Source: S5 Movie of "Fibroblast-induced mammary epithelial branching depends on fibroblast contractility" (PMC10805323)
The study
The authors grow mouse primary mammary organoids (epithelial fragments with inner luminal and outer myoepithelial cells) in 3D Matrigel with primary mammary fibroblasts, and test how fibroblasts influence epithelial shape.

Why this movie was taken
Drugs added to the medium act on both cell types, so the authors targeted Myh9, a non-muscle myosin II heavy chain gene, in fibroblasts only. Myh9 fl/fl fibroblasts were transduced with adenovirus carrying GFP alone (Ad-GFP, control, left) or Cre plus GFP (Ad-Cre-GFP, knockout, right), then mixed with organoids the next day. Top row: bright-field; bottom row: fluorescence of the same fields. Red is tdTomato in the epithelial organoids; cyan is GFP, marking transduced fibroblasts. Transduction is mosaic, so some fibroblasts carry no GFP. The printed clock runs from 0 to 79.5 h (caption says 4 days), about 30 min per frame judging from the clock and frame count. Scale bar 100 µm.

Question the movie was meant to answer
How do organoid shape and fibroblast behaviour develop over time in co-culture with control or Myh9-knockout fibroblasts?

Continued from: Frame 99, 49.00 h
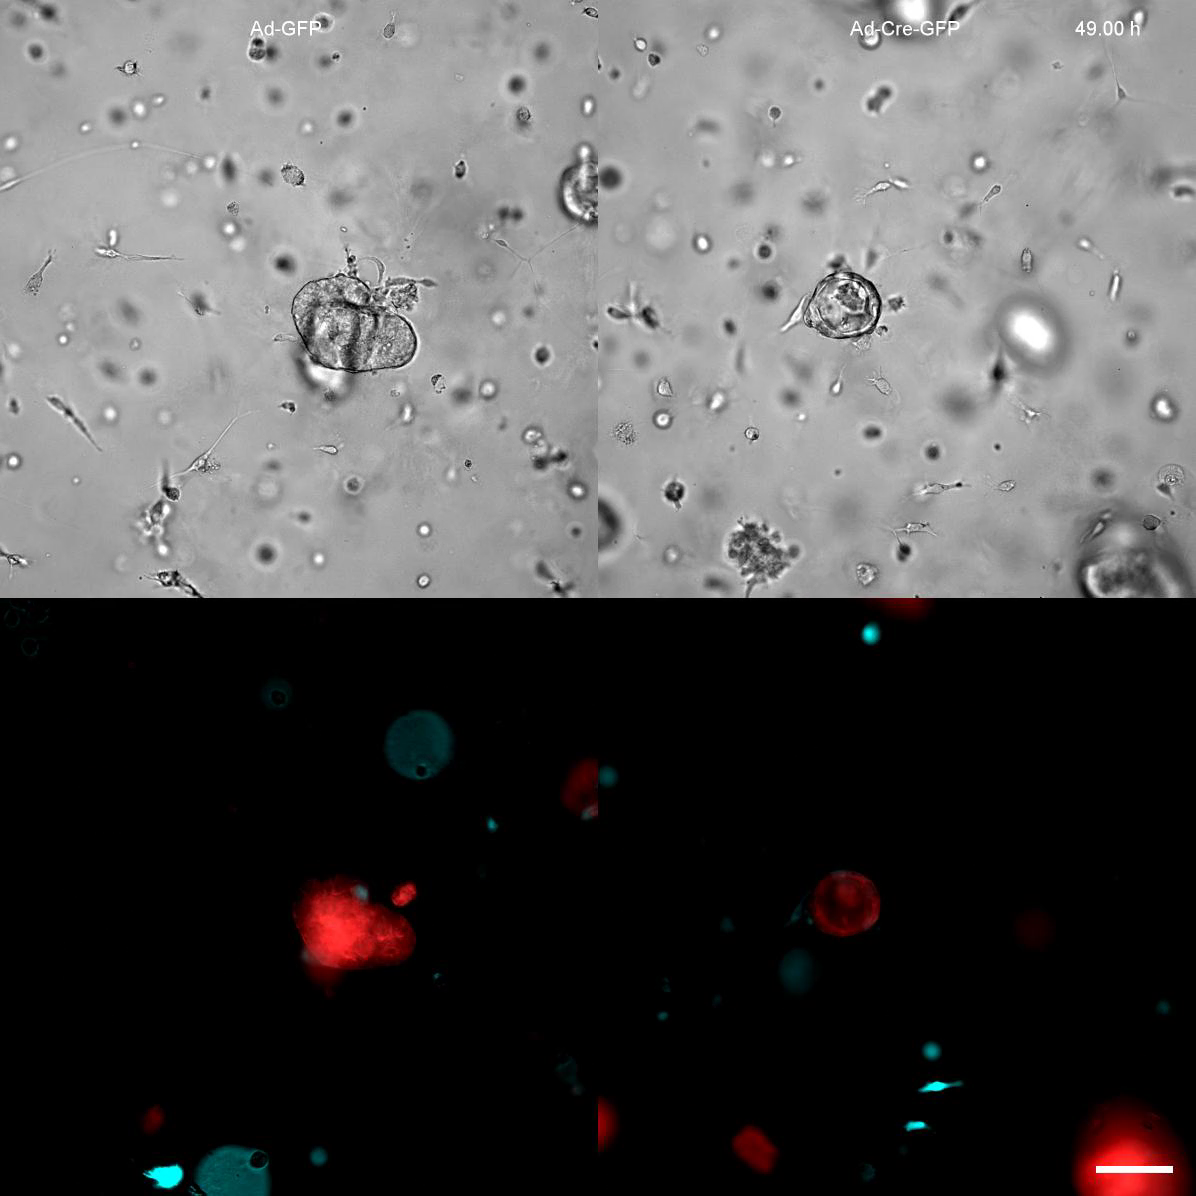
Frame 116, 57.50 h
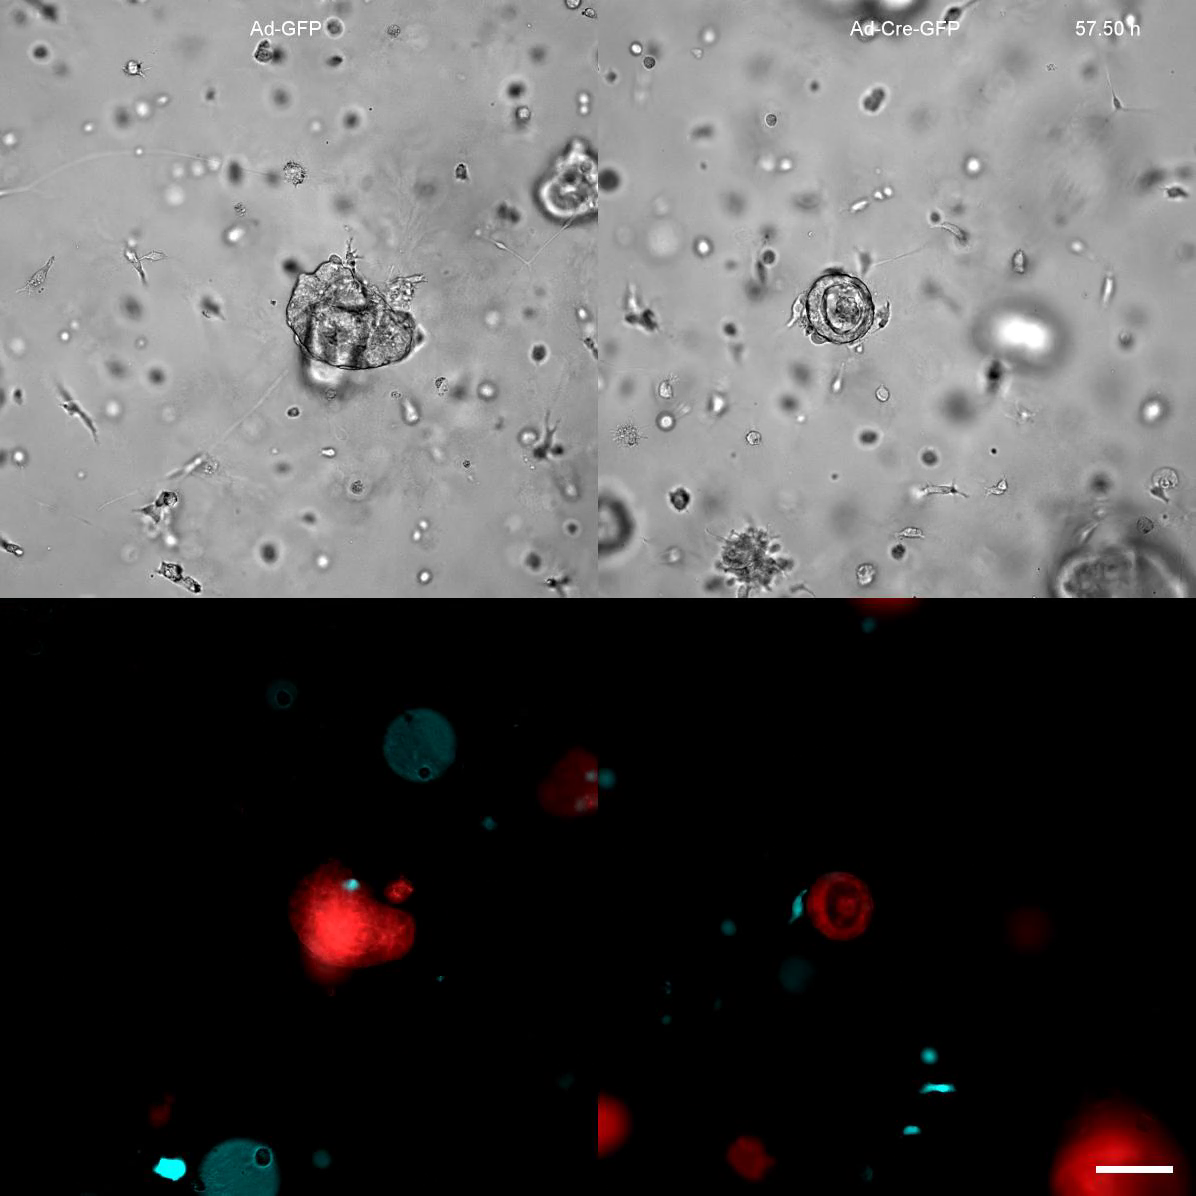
The control epithelium folds further, its broader lobe turning from smooth to knobbly and angular as the notch deepens and the organoid thickens across the lobes from about 125 to 140 µm. The GFP-positive cell at the notch turns compact and brightens, so a transduced control fibroblast is still at the groove. That fits local constriction, but growth around a fixed point would look similar. The neighbouring control organoid carries a small knob with GFP patches beside it, but most of its tdTomato body keeps a rounded edge, so the knob may be a docked cell and is not clear evidence of folding there.

The knockout-side cyst stays round at about 90 µm. Its GFP-positive fibroblast shortens from a spindle to a bright crescent hugging the flank, perhaps partly coming into focus. Another fibroblast closes the gap to the opposite side, and an apparently unlabelled one keeps a long process toward the cyst. Cre-exposed and unmarked cells thus hold on without making a cleft. Clearer concentric outlines and tdTomato rings suggest rearrangement of the wall and inner cells, although focus may contribute.

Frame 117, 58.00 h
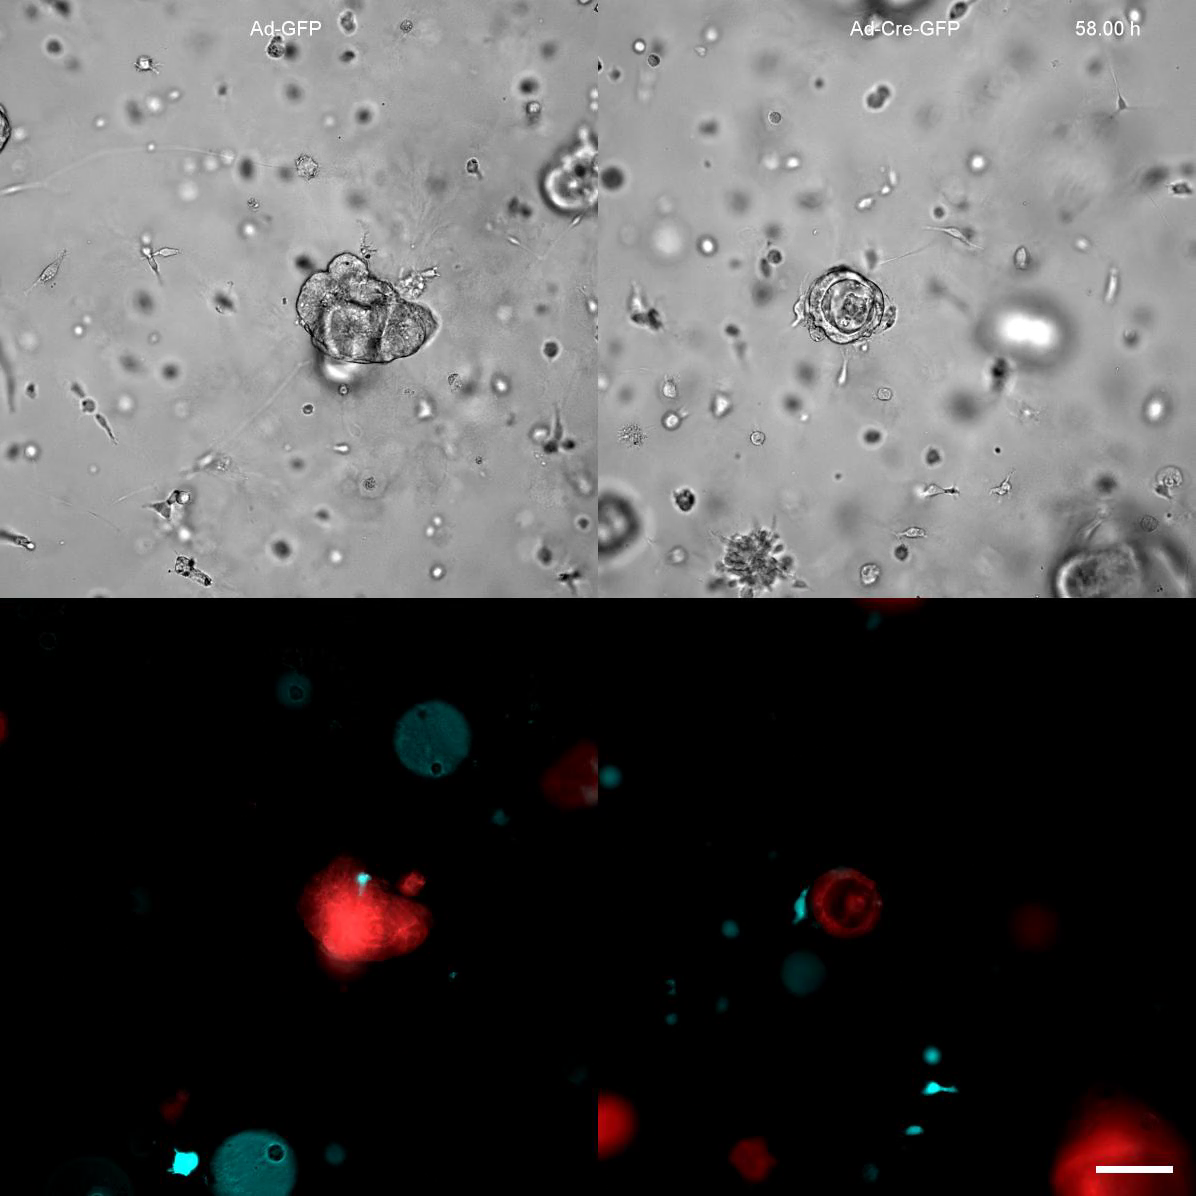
The control epithelium's folds now resolve as several rounded lobes separated by creases, and the fibroblast at the notch appears to reach into one of them. This GFP-positive cell keeps its place relative to the tissue but changes from a compact spot to a body with a short tail pointing inward, along the groove between lobes. A fibroblast wedged there could hold or tighten the cleft, though the tail shows position, not force. The whole control field shifts and its focus changes in this step, so the sharper lobes and apparent lengthening probably include a new optical plane and need not be half an hour of growth.

The knockout-side field also refocuses. Its cyst remains round and uncleft, with its GFP-positive fibroblast still on the flank and slightly more ragged; the altered inner rings probably reflect depth. Away from the cyst, a bright Cre-exposed fibroblast now shows a rounded body with one trailing process in place of a two-ended spindle. It may have drawn in one end, which would mean Cre exposure leaves it able to reshape quickly, but the new plane could hide a process, and complete myosin IIA loss is not shown.

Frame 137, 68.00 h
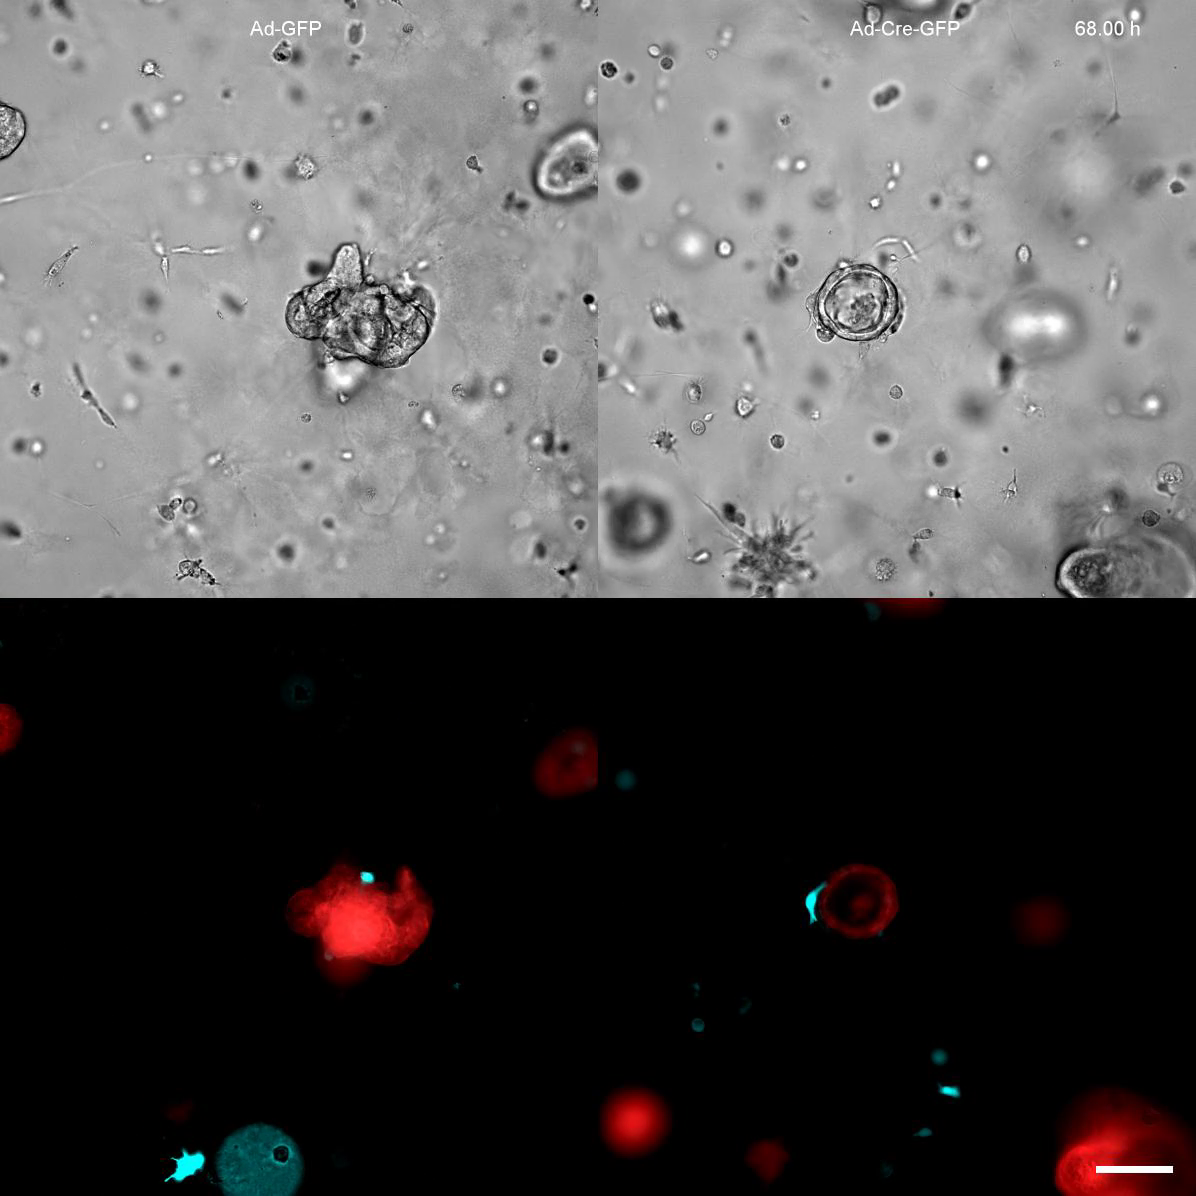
The control epithelium turns its folds into buds. One rounded knob on the control organoid lengthens steadily into a blunt finger, and the whole organoid reaches about 185 µm. The small tdTomato-positive fragment becomes teardrop-shaped by about 64 h, then appears continuous with the nearest lobe, so the two have probably joined, although overlap in depth could mimic this. The GFP-positive fibroblast briefly stretches, compacts again, and stays in the groove between finger and lobe, consistent with a cell holding a cleft while epithelium grows around it. The neighbouring control organoid is a smooth, unbudded oval with a darker tdTomato centre, so budding is not shared by every organoid in this culture.

The knockout-side cyst resumes expanding, its tdTomato wall widening from about 90 to 100 µm around a larger clear lumen, which suggests renewed fluid accumulation. Its Cre-exposed fibroblast still grips the flank without making a cleft. At the loose rod-like fragment, cells project radially as an apparently unlabelled cell closes in along a connecting strand, so tissue on this side is not uniformly cystic.

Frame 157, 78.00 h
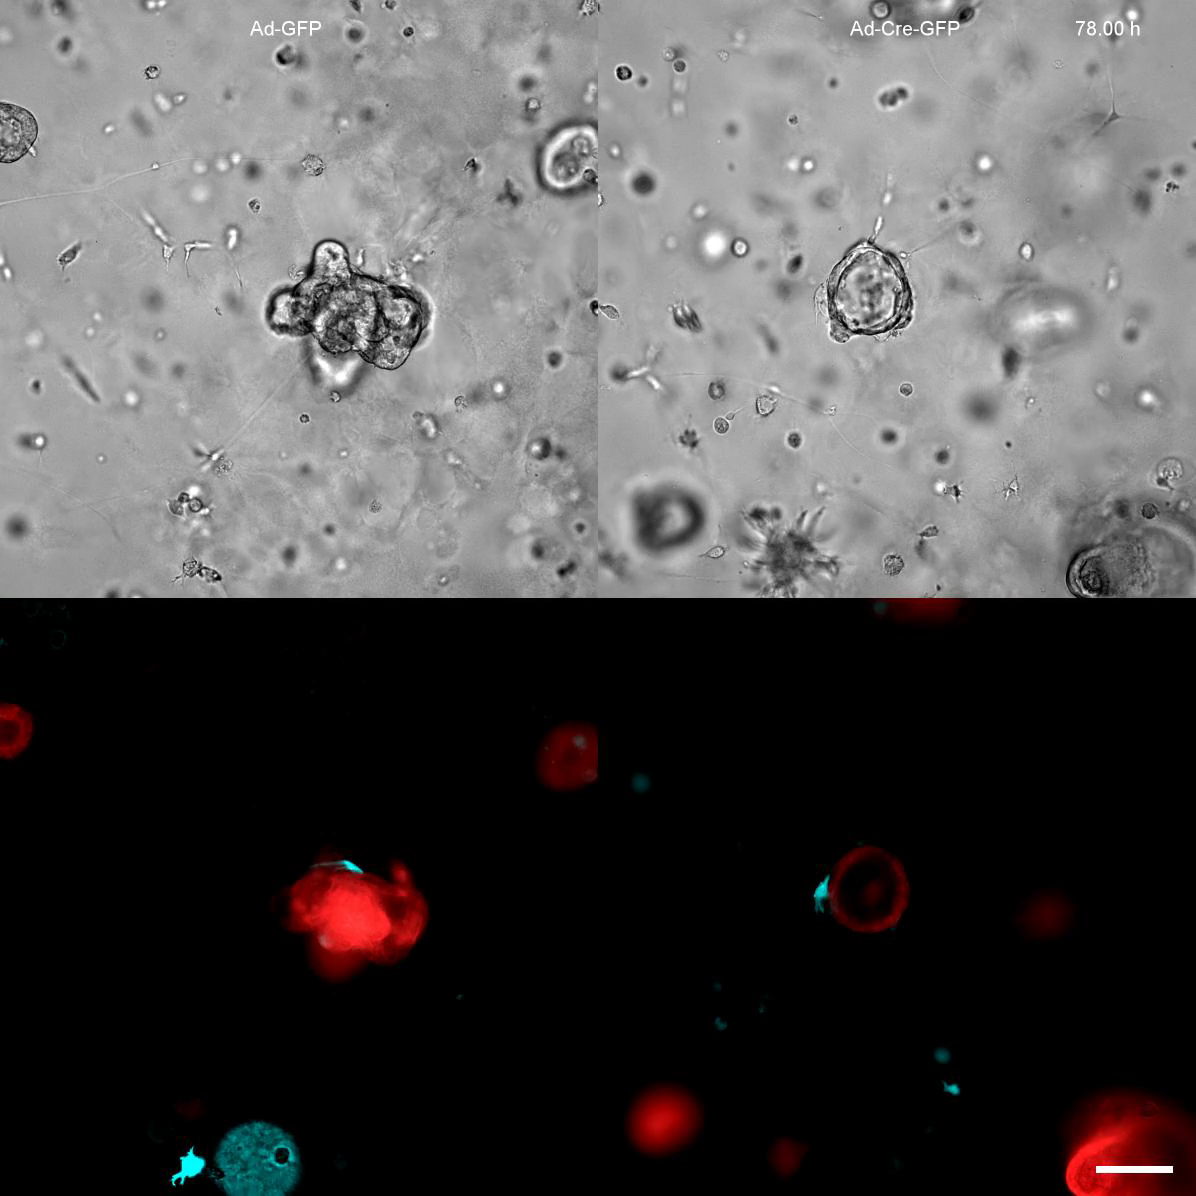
The control fibroblast at the cleft spreads as the epithelium's buds become more distinct. The GFP-positive cell changes from a compact spot to a curved strip about 60 µm long, mostly by 71.5 h, and stays stretched across the base of the blunt finger. It may be cinching that base, or merely spreading along the groove. The opposite lobe rounds into a knob and the organoid reaches roughly 205 µm, though defocus exaggerates its edges. Dark pockets open in the tdTomato of the side lobes and their centres look clear in bright-field, so lumens may be forming inside the buds. A control neighbour at the field edge shows a hollow tdTomato ring, so budding is not universal there.

The knockout-side cyst enlarges around its lumen, its tdTomato wall growing in both directions from about 100 to 110 µm. From about 71.5 h a pale cap rises where a radially anchored fibroblast without visible GFP meets the surface. The cap lies outside the tdTomato wall, which stays rounded beneath it, so it is probably a flattened fibroblast and not epithelium pulled outward. Fluid pressure probably supplies the expansion, and no cleft forms. The GFP-positive flank cell becomes ragged without indenting the wall. The rod-like fragment's connecting strand disappears, while its radial projections persist.

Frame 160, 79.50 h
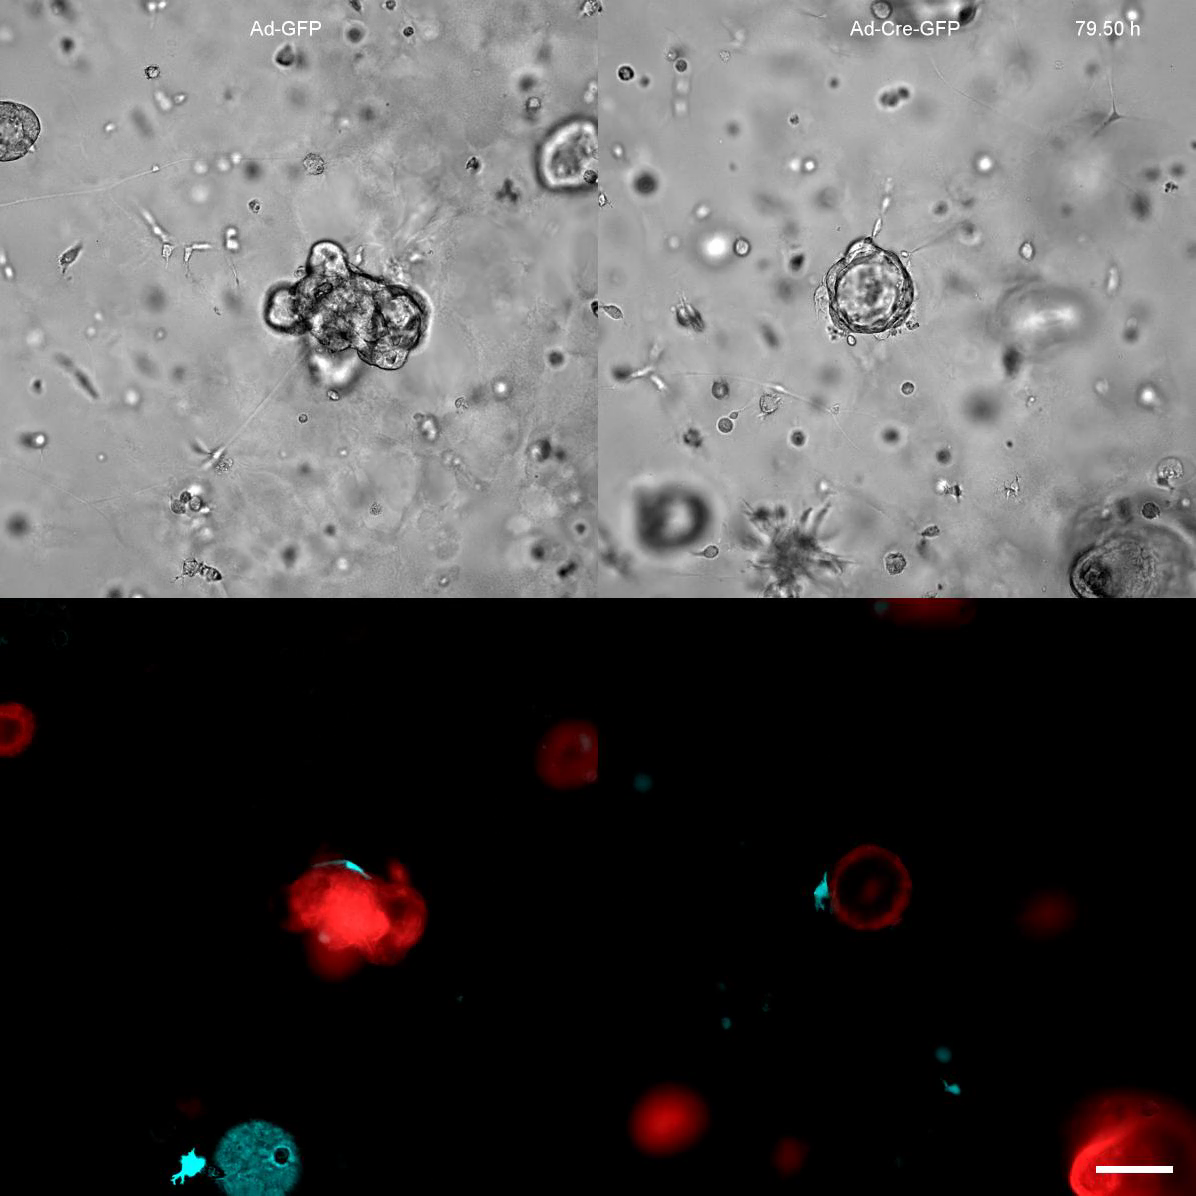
The two epithelia keep their different forms to the end: a budded control, and a round, uncleft cyst beside Cre-exposed fibroblasts. The control holds at about 205–210 µm, and its GFP-positive fibroblast stays stretched across the finger's base, so this is a lasting position; whether it pulls remains untested. The control's core is bright throughout, but its side lobes keep dark tdTomato pockets, so the buds may be hollow too, and folding separates the two organoids more surely than the presence of a lumen.

The knockout-side tdTomato wall remains a smooth ring, roughly 108 by 114 µm, with the GFP-positive cell still on its flank. Cells on the opposite edges rearrange: lobed bodies give way to small round ones, probably by retraction or fragmentation, though focus contributes. Near the radial fibroblast, the cap still lies outside the round tdTomato wall.

Overall, Cre-exposed fibroblasts protrude and attach, but no fold appears where they sit. That fits a need for fibroblast myosin IIA in folding, but mosaicism, unequal starting sizes and few organoids leave it suggestive.

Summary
Mammary epithelium first reshapes itself, and then its form appears to depend on which fibroblasts hold its surface. From 0 to about 18 h, junctional and cortical tension probably compacts the fragments in both cultures: the control shortens from about 195 to 100 µm by 12 h, while the smaller knockout-side fragment is already oval by 4 h. Fibroblasts meanwhile change from round to spiky or spindle-shaped, and some reach the epithelium from about 6–12 h.

The two organoids diverge from about 30 h. The control creases, becomes two-lobed by 48.5 h, and carries several buds by 68–79.5 h, reaching about 205 µm. A GFP-positive patch, probably one fibroblast, is distinct at the end of the first crease from about 28 h, lies in the notch by 48.5 h, and is stretched across a bud's base from 71.5 h, where it could constrict the tissue as it grows.

The knockout-side organoid opens a lumen by 39 h and remains a round cyst, growing to about 108 by 114 µm, probably by fluid. Cre-exposed fibroblasts attach to it, but no cleft forms.

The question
The movie answers this partly. With control fibroblasts, the central organoid folds and buds (39, 57.5 and 79.5 h) with a transduced fibroblast at the groove from its start. With Cre-exposed fibroblasts, the central organoid stays a smooth cyst, although GFP-positive cells extend processes, approach and hold its flank (18.5, 39, 57.5 and 79.5 h). This fits fibroblast myosin IIA being needed for folding more than for protrusion or contact. In other work, inhibiting myosin II in fibroblasts in 3D collagen left their orientation toward a growth factor intact but impaired efficient migration [PMC4623072]. The paper's S4 movie agrees: an organoid with siMyh9 fibroblasts stays round to 107 h while its control branches. It is not proof: force and MYH9 loss are not measured, many fibroblasts lack visible GFP, the control organoid started larger, and hollow, unbudded organoids also lie at the control field's edge at 79.5 h.

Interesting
The hollow cyst may be a stage that fibroblasts fold, with the knockout culture stopping there. In the paper's S1 movie an organoid with unmodified fibroblasts is a cyst until about 65 h and lobed by 71 h, while one without fibroblasts or growth factor shrinks to a ball of about 100 µm. FGF2 likewise starts budding from cystic organoids [PMC8988230]. The knockout-side organoid grew, so its fibroblasts may still supply growth signals and lack only the folding step; a delay is the alternative. Confidence is moderate. Size-matched organoids filmed for longer, with and without attached fibroblasts or their conditioned medium, would separate these.

The groove fibroblast is in place before the notch (28–48.5 h), so it could help start the cleft as well as hold it. Confidence is low, since unlabelled cells sit nearby and focus varies. Laser-cutting that cell should let the groove relax if it carries tension; bead tracking would map matrix pull.

The knockout-side rod-like fragment becomes a star of radial projections by 79.5 h while its tdTomato signal stays compact and becomes faint. The projections may be unlabelled fibroblasts colonising a failing fragment, or dim epithelial cells escaping. A similar faint, spiky cluster appears in the paper's S2 co-culture movie, whose caption mentions no knockout, so Myh9 loss is probably not the cause. Confidence is low. Keratin and PDGFRα staining with a death marker would distinguish these.

